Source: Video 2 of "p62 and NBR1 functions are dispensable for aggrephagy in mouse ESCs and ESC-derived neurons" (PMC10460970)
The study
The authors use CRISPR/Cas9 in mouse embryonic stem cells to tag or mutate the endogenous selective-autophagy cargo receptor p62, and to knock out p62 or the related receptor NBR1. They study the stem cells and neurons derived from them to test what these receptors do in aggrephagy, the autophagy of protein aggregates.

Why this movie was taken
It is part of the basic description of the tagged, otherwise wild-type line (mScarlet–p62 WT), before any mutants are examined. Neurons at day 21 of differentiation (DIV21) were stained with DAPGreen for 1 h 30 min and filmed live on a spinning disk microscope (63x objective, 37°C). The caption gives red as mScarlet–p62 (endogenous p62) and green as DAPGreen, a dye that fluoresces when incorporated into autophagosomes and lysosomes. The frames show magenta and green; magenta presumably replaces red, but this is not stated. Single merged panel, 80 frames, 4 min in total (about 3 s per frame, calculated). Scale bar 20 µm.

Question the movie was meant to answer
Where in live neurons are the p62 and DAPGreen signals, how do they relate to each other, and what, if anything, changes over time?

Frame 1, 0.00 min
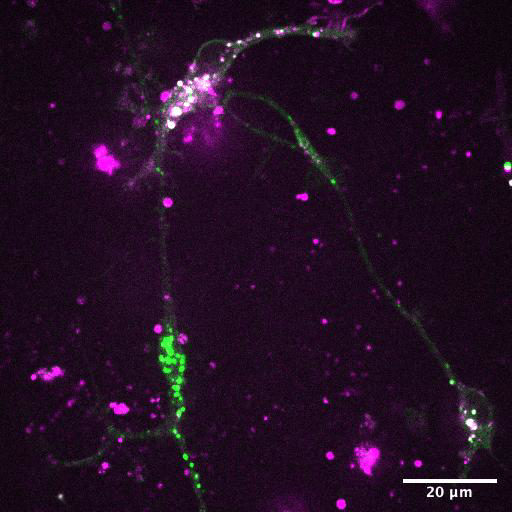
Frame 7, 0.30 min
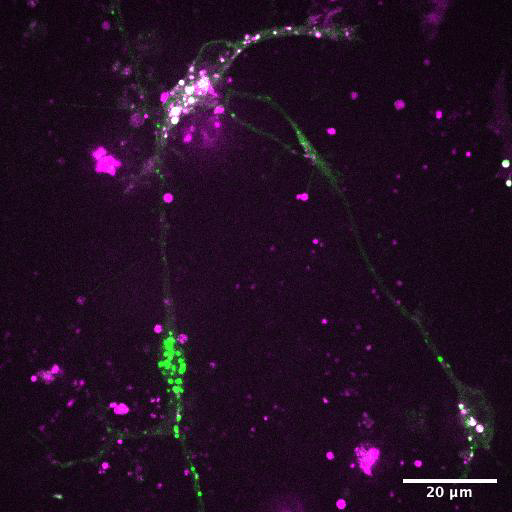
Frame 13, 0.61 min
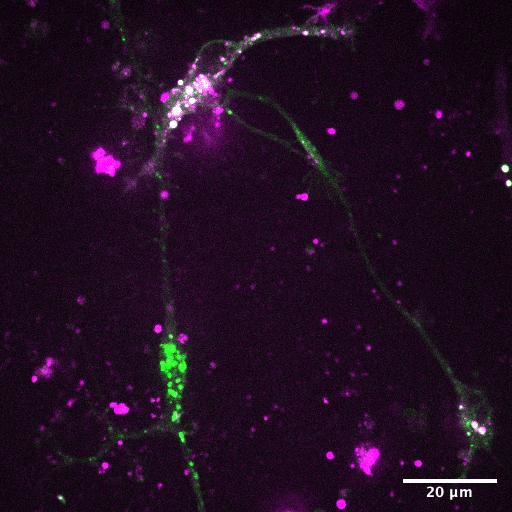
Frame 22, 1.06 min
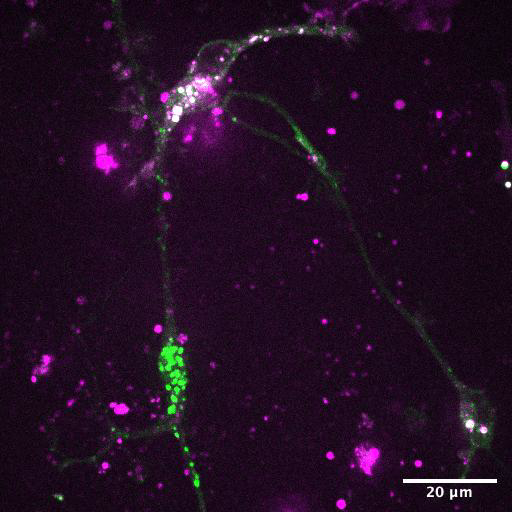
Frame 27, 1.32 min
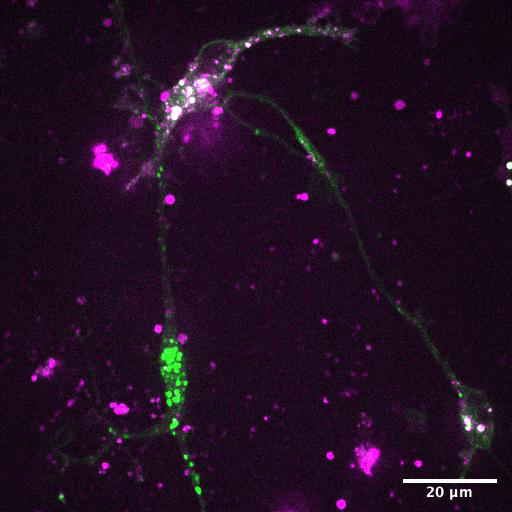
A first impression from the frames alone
The store's upper edge and a p62 spot in the process above slide together, slowly, toward the branch point. Seen: measured against two mScarlet bodies beside the process that stay put, the upper edge of the DAPGreen store moves down about 5-6 µm in 4 min. A dim p62 spot in the process above slides roughly 6 µm the same way, apparently faster early than late. The lower exit stays at the branch point, so the store compacts. Known: this is about 1.5 µm/min, far slower than the 0.5-2 µm/s vesicle runs in the same process, and close to speeds reported for slow axonal transport and for neuronal migration. Inference: the contents may be moving in bulk, by cytoskeletal sliding, by contraction of the process, or as a spindle-shaped cell body advancing toward its forked leading process. Individual motor-driven vesicle runs would not explain the shared movement. The notes recorded the shift but not the match to slow transport speeds.

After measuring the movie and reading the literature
A vesicle-packed swelling creeps toward a fork
In one live nerve-cell movie, a vesicle-packed swelling and a p62 clump just behind it creep toward a fork by about 6 and 8 micrometres in four minutes, but what the swelling is and what moves it cannot be told.

The tests that would name this structure are missing: there is no nuclear, actin or microtubule label. Everything below concerns one swelling and one p62 spot in one movie.

The observation holds. Small bodies beside the process stay within half a pixel in y, while the upper and middle parts of the DAPGreen store move 5.5-6.5 µm toward the fork and the lowest part about 1 µm. The store shortens by about a third. The p62 spot above it is one continuous track of about 7.8 µm: fast, then nearly still, then fast again. Its steps follow those of the store (r about 0.7), yet it gains about 2 µm on the store's edge, so the two are only loosely coupled.

Does the swelling move, or only its contents? A first fit suggested that the outline shifts by 5-7 µm, but that fit is dominated by the bright store. I therefore looked beyond the store's blur. There the rear taper does thin, from 16 to 7 pixels at one level, and the thinning follows the store. Farther back the width does not change. In front the neck broadens, but it also fills with granules. I conclude that an advancing swelling is likely, about 65%; packing of contents against the fork remains open, about 22%.

The first reader's match to slow axonal transport is only a match of speeds. The red pattern over the process above, taken as a whole, does not shift, but the part nearest the swelling could not be tested because planted shifts were not recovered. Bulk movement measured in growing axons is about five times slower.

What the swelling is must be inferred. The nearest known behaviour is a migrating neuron whose body jumps toward a forked leading process at similar speed. The source paper also shows granule-filled spindles as stills, in the untagged line and in wild type, which makes a cell body slightly more likely than a travelling neurite swelling of the growth-cone-wave type. No nucleus is visible, but that test fails on a real soma here too.

None of four other movies shows a moving store; Video 5 has one granule-free swelling whose rear edge shifts, depending on threshold. The figures opened for this experiment (1, 4, 5, S1-S4) plot no motion. What is left as new is only the visible cargo, in a single case.

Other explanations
1. Local contraction or packing of contents against the fork with no body advancing, about 22%. For: lower granules hardly move, the store shortens; a thinning rear taper would fit this too. Against: the neck in front broadens, though with granules.
2. Sliding of the process or slow axonal transport, about 7%. For: same order of speed, and the spot lies in the process. Against: the red pattern over rows 205-292 does not shift, but the nearest part, rows 245-292, could not be tested; bulk translocation in chick axons is 13-18 µm/h, about five times slower. A speed match alone is weak.
3. Independent motor-driven movement of spot and granules, about 4%. For: the spot outpaces the store in bursts. Against: shared pause.
4. Drift, focus or tilt, about 2%. Against: steady neighbouring dots, no intensity trend.

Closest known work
Nearest, PMC7642122 (opened): migrating cortical interneurons, branched leading process, swelling then saltatory cell-body movement, mean 55 and maximum 132 µm/h. Same geometry and speed range. Differs: MGE explants; nothing on lysosomes or p62 in the passages read.
PMC4805541 (opened): actin waves 2-3 µm/min widen the neurite and hold back vesicles that move at about 50 µm/min. Differs: DIV1, labelled actin, growth-cone shape.
PMC5741660 (opened): waves 2.2 ± 0.4 µm/min; DIV1-2.
PMC5544698 (opened): bulk movement of microtubules and mitochondria, 13-18 µm/h; slower.
PMC4289176 (title and abstract only): actomyosin places organelles before nucleokinesis.
Left as new: only the visible cargo, DAPGreen granules with a p62 spot trailing, in 1 swelling.

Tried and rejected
Largest-region edge detector: noisy at the lower end. Spot tracking after frame 71: captures another body. Whole-profile outline fit: dominated by the store, so replaced by rows beyond its blur. Near-upstream matching, rows 245-292: planted shifts not reliably recovered. Wide-band upstream matching: recovers 1 of 7 planted 10 px shifts. Nucleus test: fails on a visible soma. Lowest-threshold rear haze: unstable. Second green swelling in the movie: no steady advance.

